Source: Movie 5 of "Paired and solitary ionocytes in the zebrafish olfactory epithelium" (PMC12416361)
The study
The authors use gene expression data, in situ hybridization, electron microscopy and live imaging to characterise ionocytes (mitochondria-rich, ion-transporting cells) in the zebrafish olfactory organ, and to ask how they develop.

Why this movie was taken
It follows living cells in the olfactory pit of an anaesthetised, agarose-mounted larva, from 3 days post-fertilization, at 28.5 °C on a spinning disk confocal. The transgenic line Tg(dld:hist2h2l-EGFP) carries a histone-EGFP reporter for the Notch ligand gene dld, so labelled nuclei are seen. It was chosen because dld is active in the ionocyte lineage of another organ, the lateral line neuromast. Single panel, one channel, apparently in inverted grayscale (darker = more EGFP). Red and cyan dots are added marks on cells the authors followed. The printed clock runs from 79 h to 94 h (presumably hours post-fertilization) over 198 frames; the frame interval is not stated. Scale bar 5 µm.

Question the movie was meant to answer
Where do olfactory ionocytes come from, and how do labelled cells in the pit change in position, number and brightness over time?

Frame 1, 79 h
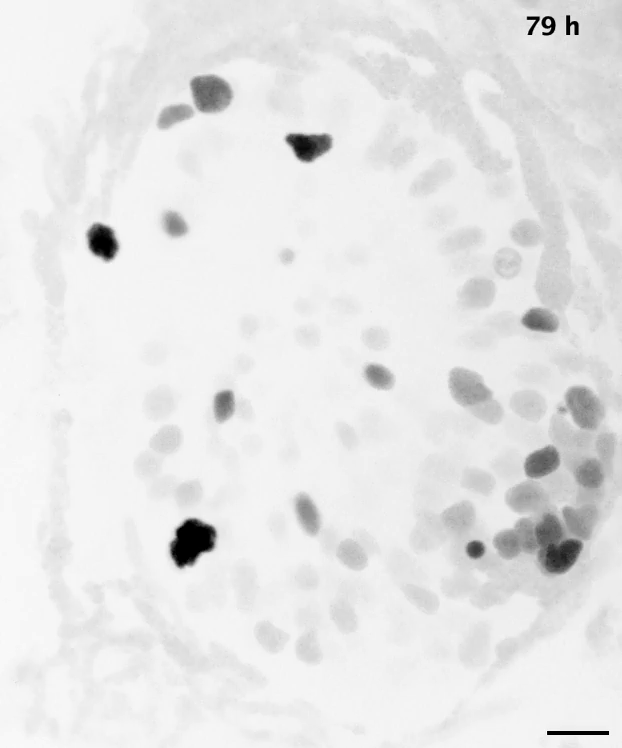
The larval olfactory pit is a cup of epithelium in which sensory neurons detect odours in water moved by surrounding ciliated cells. Supporting cells, progenitors and ionocytes share this tissue; ionocytes use mitochondria-driven transport and probably help set the ionic conditions around the sensory surface. In the lateral line neuromast, ionocyte precursors come from surrounding skin cells, migrate in and use Notch signalling to take on different fates. The experiment asks whether olfactory ionocytes have a comparable origin, from outside the pit or from progenitors within it.

At 79 h, dld reporter levels already differ widely among the cells. A crowd of moderately to strongly labelled nuclei sits at one edge of the pit, possibly a zone of recent neurogenesis or progenitor activity, since newly forming neurons can also express Delta ligands. Elsewhere, single strong nuclei lie among many faint ones, and a few very strong nuclei with irregular outlines sit near the margin or farther inside. These could be ionocyte-lineage cells, but the reporter alone cannot identify them. Stable histone-EGFP can outlast dld transcription, so strong label records recent or accumulated expression. A small, round, dense body near the crowd may be a dying cell's condensed nucleus. No division or migration can be judged yet.

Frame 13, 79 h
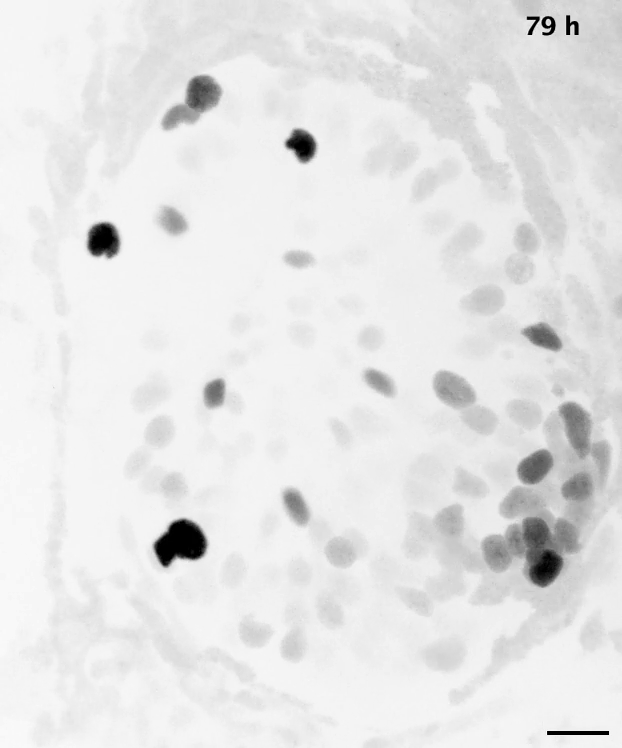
A dying cell's remains are probably being cleared from the dld-rich zone. The small dense body shifts toward the edge of the crowd, appears as two smaller pieces, fades and is gone, all within the same clock hour. That strengthens the earlier reading of a condensed apoptotic nucleus, since splitting and fading suit breakdown, perhaps inside a neighbouring cell that engulfed it, although the last remnant could have left the imaged depth. Some cell death is expected in growing sensory epithelium.

The surrounding cells largely keep their neighbours, and none visibly divides. The most strongly labelled cells instead reshape their nuclei: the broad, angular one inside the pit becomes compact and notched, and the large irregular one becomes two-lobed. Forces from the cytoskeleton or crowded neighbours could cause this, but these cells have not clearly travelled through the epithelium, because most nuclei share a small tissue drift. Nuclear shape alone does not identify them as ionocyte precursors.

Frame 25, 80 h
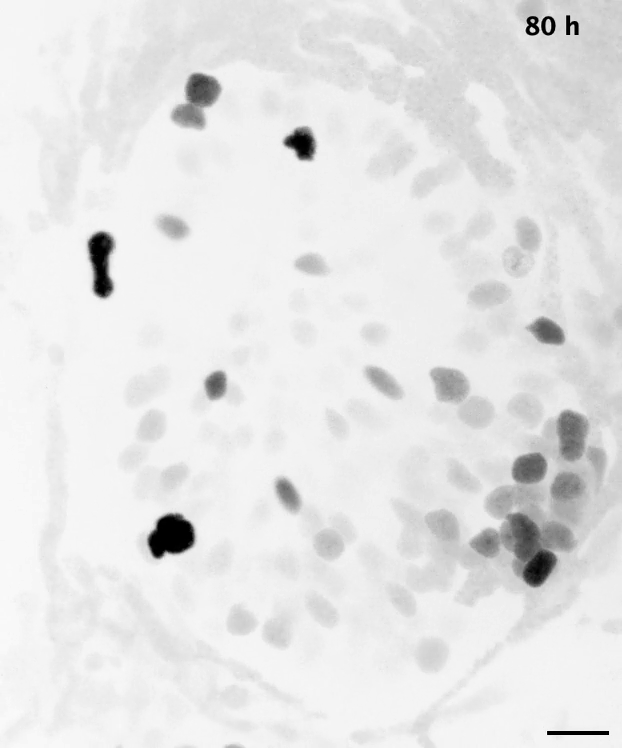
A strongly labelled cell at the pit's margin is probably pushing its nucleus through a tight gap between neighbours. Its nucleus stays compact for most of the interval, then quickly sends a tapered end along the margin, and chromatin fills that end until two lobes are joined by a thick neck. In other migrating cells, actomyosin forces squeeze the nucleus, the largest and stiffest organelle, through constrictions in this way. Division is the main alternative: sister chromatids can also stay bridged during separation. However, no metaphase plate was evident, and the tapering came first, so I favour squeezing; whether the lobes rejoin or part will decide. Either way, this cell is much more active than most of its neighbours.

In the weaker cell of the nearby marginal pair, the nucleus slides against its partner's, overlaps it and rounds up beside it, without leaving the site. Across the pit, one pale nucleus that was coarsely textured from the start gathers its chromatin into fewer, denser clumps. Its outline stays round and intact, so this need not be mitosis or death; some differentiated cells keep heterochromatin in such clumps. Most other cells keep their places and reporter levels.

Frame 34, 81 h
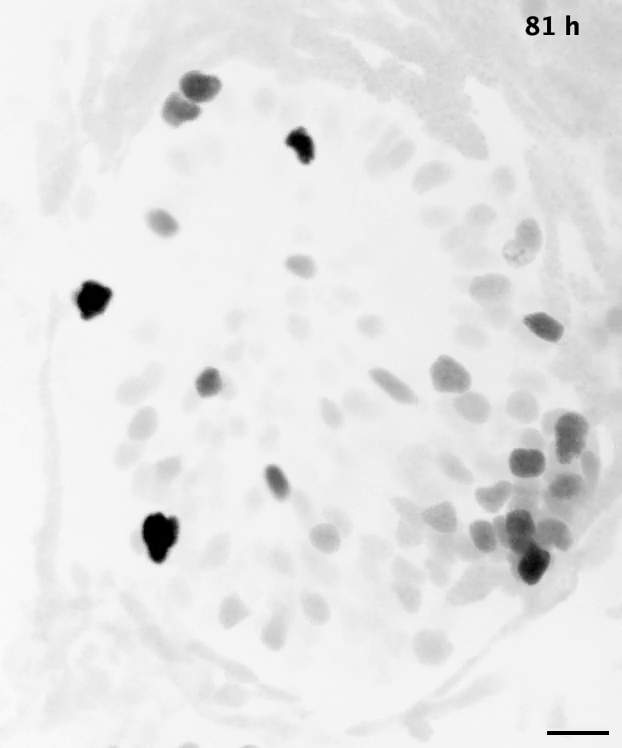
The strongly labelled marginal cell has completed its nuclear squeeze, which settles the question left open last time: this was translocation, not division. Chromatin emptied from the rear lobe through the neck into the leading lobe, which swelled while the rear shrank to a thin tail and was drawn in, leaving one compact, angular nucleus. From the first tapering to the last of the tail, the transfer took about 45 minutes, and the nucleus then nearly stopped. It advanced about 3 µm along the pit margin in this interval and nearly 5 µm since the squeeze began, against the slight tissue drift, so this is real movement. Actomyosin contraction behind the nucleus, or pulling from ahead, could drive it. Such mobility fits a migrating precursor, but does not show where the cell originated.

The large, intensely labelled nucleus farther along the margin draws its side lobe into a tapered end without clearly advancing, perhaps preparing to move. The speckled nucleus keeps its clumped chromatin and round outline, now pressed against its neighbour. It forms no metaphase plate, which makes mitosis less likely and leaves slow degeneration or a stable chromatin pattern.

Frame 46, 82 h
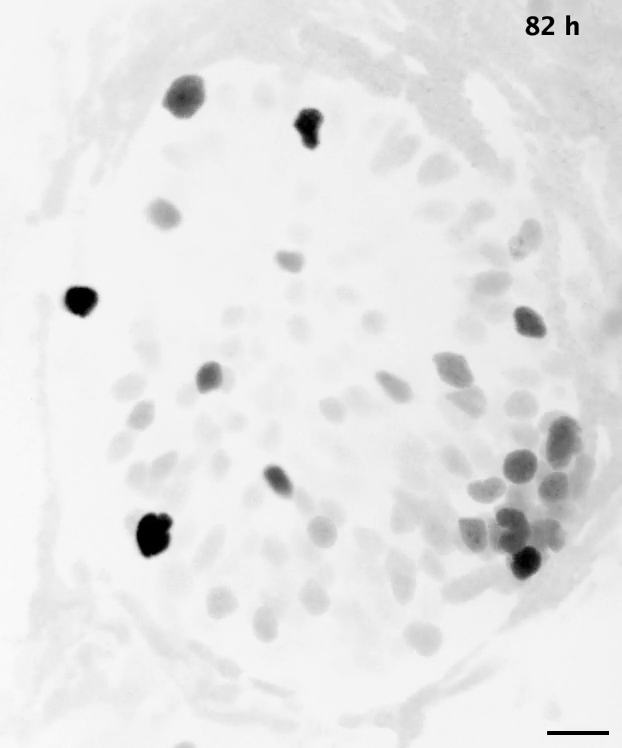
A pale cell beside the dld-rich zone dies and is cleared within about an hour. Its intact nucleus swells and turns grainy, abruptly breaks into a few dense round bodies, then these shrink and fade until none remains. Condensation, fragmentation and rapid loss suggest apoptosis followed by digestion inside a neighbour or extrusion, and support the same reading of the earlier body. By contrast, the speckled nucleus across the pit persists with its outline intact, so its degeneration is less certain.

The marginal pair now appears as one large rounded nucleus. The weaker partner flattens, then its outer end draws progressively over the other. The two began as nuclei clearly apart and unequal in label, and their combined footprint is now smaller and darker than before, so they most likely lie one above the other in depth while changing places. Renewed separation would confirm this.

The cell that squeezed through the margin rounds its nucleus and shifts only about 1 µm, suggesting relaxation after confinement. The largest intense nucleus loses its taper and regains a lobe without clear travel, weakening my guess that it was preparing to move.

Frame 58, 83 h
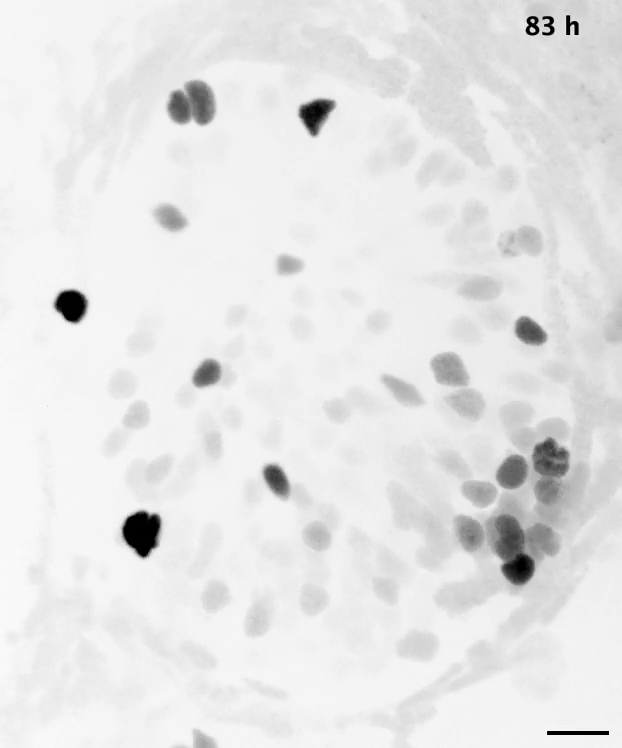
A progenitor-like cell in the dld-rich zone is probably entering mitosis, the first such sign here. Its elongated nucleus keeps its shape for most of the interval, then rounds up, and its chromatin breaks into coarse, dense clumps late on. This fits chromosome condensation in prophase or prometaphase, and would support local proliferation. Early apoptosis can also clump chromatin; a metaphase plate and two daughters would settle it.

In the marginal pair, two smooth nuclei reappear with a clear boundary, pressed flat against each other, which confirms that they had overlapped in depth while turning around one another. Their reporter levels now look more alike than at first. Division is less likely, because I saw no condensed chromosomes first.

The intense, irregular nucleus deeper along from the pair becomes a wedge, its narrow end shrinking as its outer end broadens. It shifts about 1 µm toward the margin, suggesting active force without clear migration. Across the pit, the speckled nucleus comes out from beside its neighbour at about its earlier size, its chromatin still clumped. With no shrinkage and no clearance, it shows nothing of the rapid death seen in the pale cell.

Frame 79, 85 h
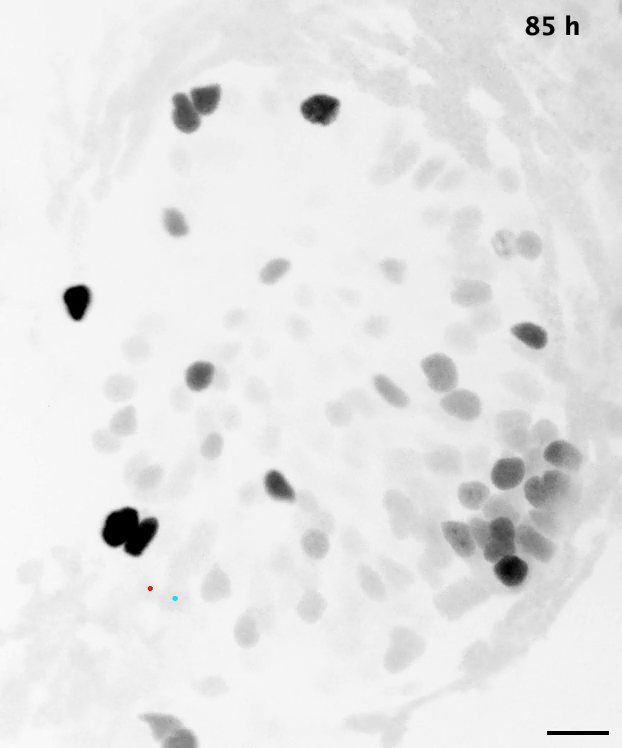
The mitotic cell in the dld-rich zone divides. Within about 20 minutes its clumped chromatin tightens, pinches and parts into two dense masses side by side, which then smooth out into two daughter nuclei that drift slightly apart. No debris appears, so the apoptosis alternative is excluded, although no flat metaphase plate is seen, perhaps because it was tilted or brief. This is direct evidence of proliferation within the pit, but not of an ionocyte fate.

Along the margin, the very intense "two-lobed nucleus" is more likely two closely pressed cells, correcting my single-cell reading. Its notch deepens gradually until a broad nucleus and a slim one lie side by side. A division there cannot be excluded, because saturated signal would hide condensed chromosomes. Late in the interval two very faint nuclei become discernible beside this pair, and the authors' two tracking marks are placed on them: reporter accumulation there is only just above background.

The other marginal pair keeps turning, its shared boundary swinging through a large angle, as expected of adherent partners. A neuromast ionocyte pair in the authors' companion recording also changes its order, so both pairs are plausible candidates.

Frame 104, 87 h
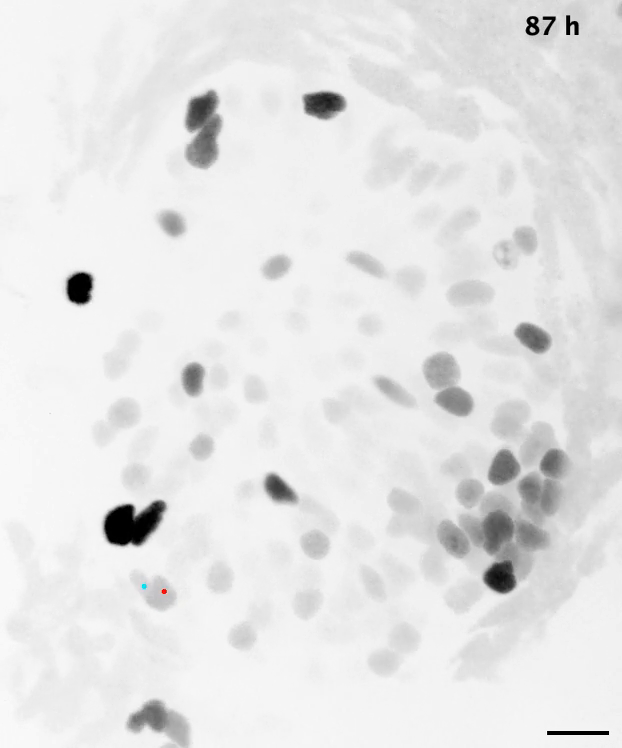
The two marked cells turn around each other just inside the pit margin while both begin to gain dld reporter. They draw together, stand end to end, then exchange places by mid-interval and hold the new order. In neuromasts, nascent sister hair cells also invert by rotating around one another (PMC10259515), so rotation is a known behaviour of young cell pairs, but not one specific to ionocytes. The cell marked red becomes the more strongly labelled of the two, several times above its first level, while its partner gains much less. In neuromast ionocyte pairs, dld reporter likewise becomes unequal between the two sisters (PMC11528218). A shift in depth could contribute, but the climb is steady.

A second unequal rise occurs in a pair beside the dld-rich zone: the formerly paler nucleus, on the zone's side, gains more than half its label again and overtakes its partner, which stays constant without changing place.

The other marginal pair keeps turning while stretching: its nuclei pass from stacked to side by side, then nearly end to end, reaching slightly farther into the pit. The intense pair's cleft widens as the slim nucleus swings outward, strengthening the two-cell reading. Outside the pit, labelled nuclei repeatedly change shape and come nearer, perhaps motile cells, but none visibly enters.

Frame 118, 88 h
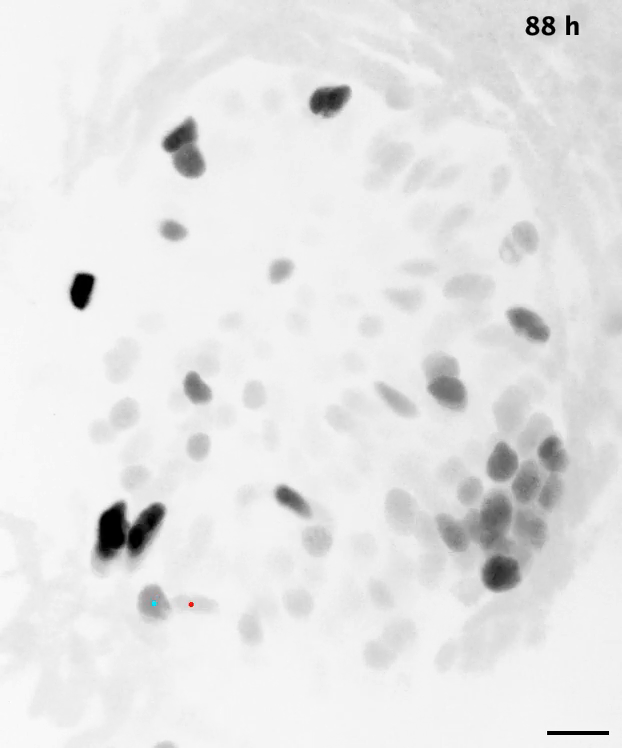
One nucleus of the marked pair keeps accumulating dld reporter, nearly doubling its label, while the other stays pale. Early on the two overlap, and when they part the strong nucleus lies on the side that carries the cyan mark and the pale one carries red. Because stable histone-EGFP cannot dim so quickly, and the stronger level climbs smoothly through the overlap, the cells most likely traded places while the marks kept their sides, so which mark belongs to which earlier cell is uncertain. The pale, red-marked nucleus then stretches and advances about 2 µm toward the pit interior. In neuromasts, the dld-high sister becomes the foxi3a-expressing ionocyte (PMC11528218); here fate is not shown.

Near the adjacent rim, a weakly labelled, tapered nucleus emerges from beneath the bordering tissue beside the isolated intense cell, points into the pit, then slides back and fades. This may be a cell probing the margin or one moving through depth.

The other marginal pair shortens its nuclei and slides about 2 µm along the margin, still in contact, without approaching the rim. The paler-to-strong rise beside the dld-rich zone continues. The labelled cells outside the pit move out of view without entering, so they give no evidence of recruitment. The speckled nucleus still persists beside its neighbour.

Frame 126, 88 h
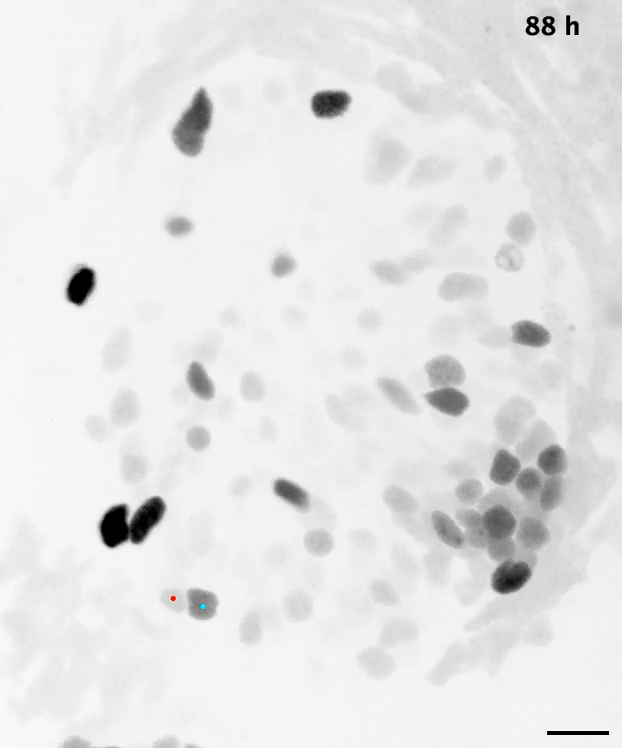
The marked pair inverts, the cyan-marked cell passing its partner to take the inner position. Its nucleus first tapers inward beside the red-marked one; the exchange itself is abrupt, within a few minutes, leaving it lobed and irregular before it rounds up, about 4 µm from where it began. The red-marked cell shifts about 1.5 µm back, so its inward extension was not integration. The stronger reporter level travels with the cyan-marked cell and keeps climbing, while the red-marked one stays pale: here label identifies the cells through the swap. The deformation suggests active squeezing past an adherent neighbour. In rotating sister hair cells of the neuromast, Notch1a and Emx2 asymmetry is not required for the rotation itself (PMC10259515), so turning and unequal dld need not share a cause, and this movie cannot separate them.

The other marginal pair stretches nearly end to end, then its nuclei slide over one another, ending about 2 µm nearer the rim without visible separation. The weakly labelled nucleus that had emerged at the adjacent rim has slipped back and is barely visible. The intense pair stays put, and the speckled nucleus still persists.

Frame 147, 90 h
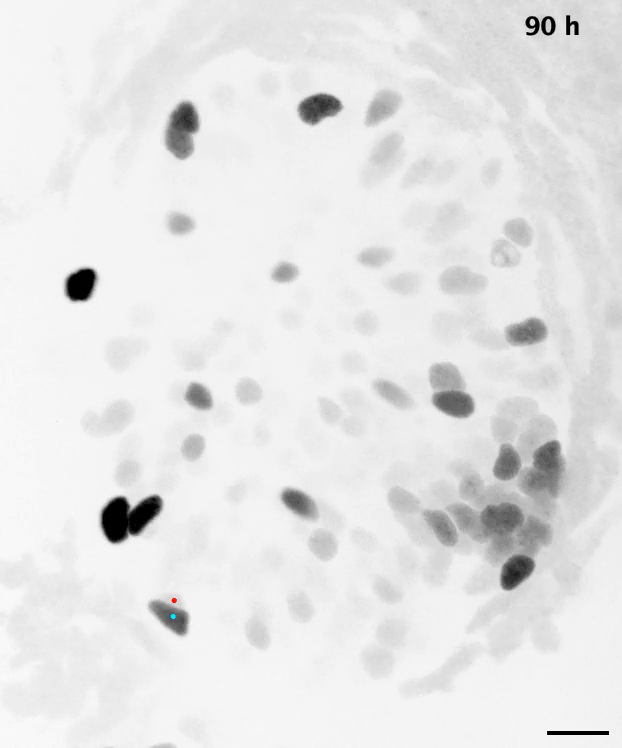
The marked pair has turned again, so the inner position gained by the cyan-marked cell was not its final place. Early on, its nucleus bends into a crescent capping the round, fainter red-marked nucleus, as expected when one adherent cell squeezes around another. It then slides about 2.5 µm back toward the margin and narrows into a wedge. The red-marked cell is lost from view mid-interval; its mark returns on the opposite side of its partner, where its nucleus is barely visible. It probably passed beneath, so the rotation also runs through depth. Through all these shapes the cyan-marked nucleus gains roughly a third more reporter while its partner stays pale, so the difference between them is still widening. Repeated turning suggests the pair has not yet settled, but does not establish Notch signalling or fate.

The other marginal pair swings side by side, opens a clear cleft, then overlaps again and returns to nearly its original order: it rocks rather than inverts. Near the adjacent rim, the weakly labelled nucleus that had withdrawn, or another like it, re-emerges from beneath the bordering tissue, slides roughly 3 µm inward and stays, its label rising. This is the clearest hint so far of a cell coming in at the margin, though movement through depth could look the same. The speckled nucleus remains uncleared.

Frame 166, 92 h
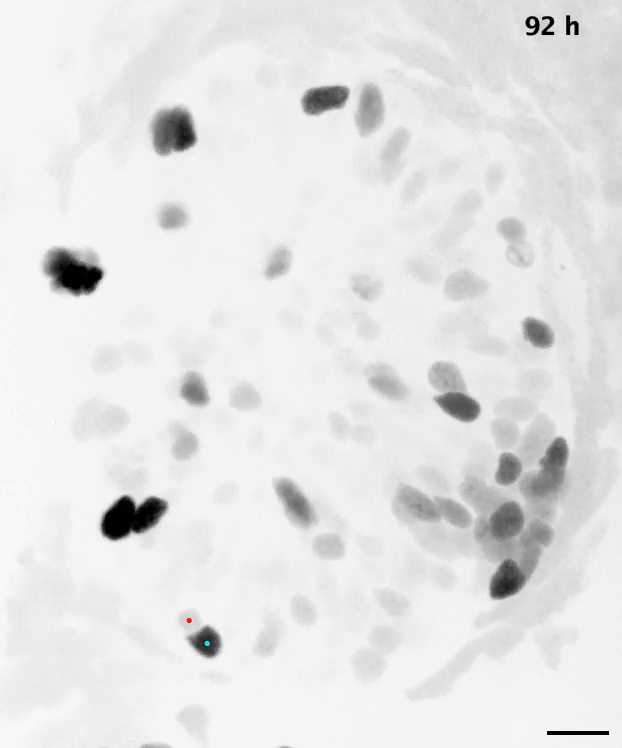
The marked cells keep shuffling but stay together. The red-marked nucleus first emerges beside its partner. The cyan-marked nucleus then curls into a crescent around it as the red one swings to the other side, disappears beneath it, and returns near its starting side. This looks more like rocking through depth than a lasting inversion, so the pair has not settled. Late on, the cyan-marked cell moves roughly 3 µm along the margin, beyond local drift. Its nucleus goes on darkening steadily, by about another quarter, without a matching loss of area, so this is continued reporter accumulation rather than chromatin packed by rounding. Its partner stays pale throughout; sustained dld activity in only one of the two fits the dld-high and dld-low sisters of neuromast ionocyte pairs (PMC11528218), but does not reveal fate here.

The other marginal pair swings about 90° quickly, early on, from stacked to side by side, then mostly holds that order, again suggesting adherent partners. Beyond it, the newly emerged rim cell keeps its place and elongates.

The isolated, intense marginal nucleus becomes broad and ragged only at the end. Mitosis or fragmentation is possible, but other nuclei also look stretched or doubled, so movement during acquisition is likelier. The speckled nucleus still persists.

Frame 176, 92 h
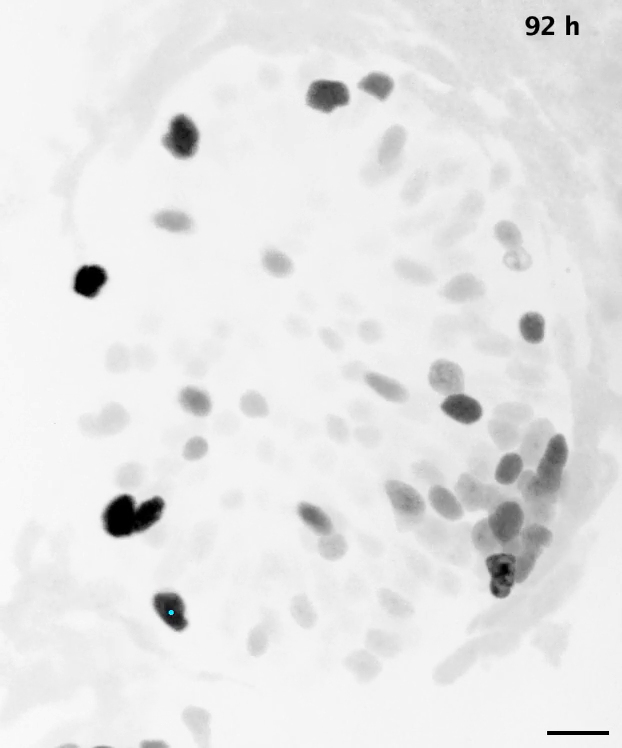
The marked pair reshuffles again, with the cyan-marked cell shifting nearly 4 µm along the pit margin, mostly early, while most neighbours hold their places. Its nucleus first stretches into a narrow spindle, as if squeezing past its partner, then thickens. The red-marked cell drops from view, re-emerges on the pit-interior side, and is lost again at the end, probably beneath its partner. The pair therefore still has no stable order.

The other marginal pair also keeps turning: the stronger nucleus swings across the paler one to its outer side, then largely covers it. This exceeds the rocking I described before, and again fits adherent partners.

At the edge of the dld-rich zone, a strongly labelled cell has probably begun apoptosis. Its smooth nucleus breaks abruptly, only at the end, into dense clumps around clear spaces. Mitotic condensation is possible, but the hollow, lobed appearance favours death; clearance or two daughters would decide.

The isolated intense nucleus is promptly compact again, confirming that its raggedness came from movement during acquisition.

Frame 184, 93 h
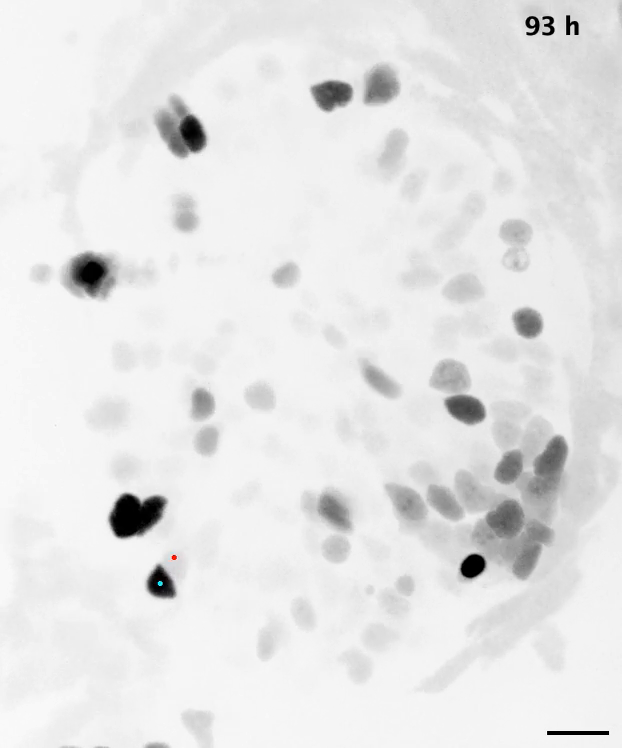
The strongly labelled cell at the edge of the dld-rich zone has died, settling last note's apoptosis-or-mitosis question: its clumped chromatin darkens, then collapses abruptly into one dense, smooth sphere with a small satellite, and no daughters appear. The collapse is fast. The satellite then disappears, while the main body remains, about 2 µm farther into the pit. Such compact chromatin is typical of late apoptosis; a neighbour may have engulfed it, but clearance is not yet visible. Nearby, small pale round bodies appear late, possibly fragments of a second dying cell.

The cyan-marked cell moves another 2 µm or so along the margin, toward the intense pair. Its faint partner drops from view early, re-emerges on the pit-interior side and stays there, perhaps a pause in their turning rather than a final order.

In the other marginal pair, the paler nucleus re-emerges, passing from stacked to side by side with the stronger one now facing the pit interior, again as adherent partners turning. The halo around the isolated intense nucleus is probably movement during acquisition, since other nuclei also look doubled.

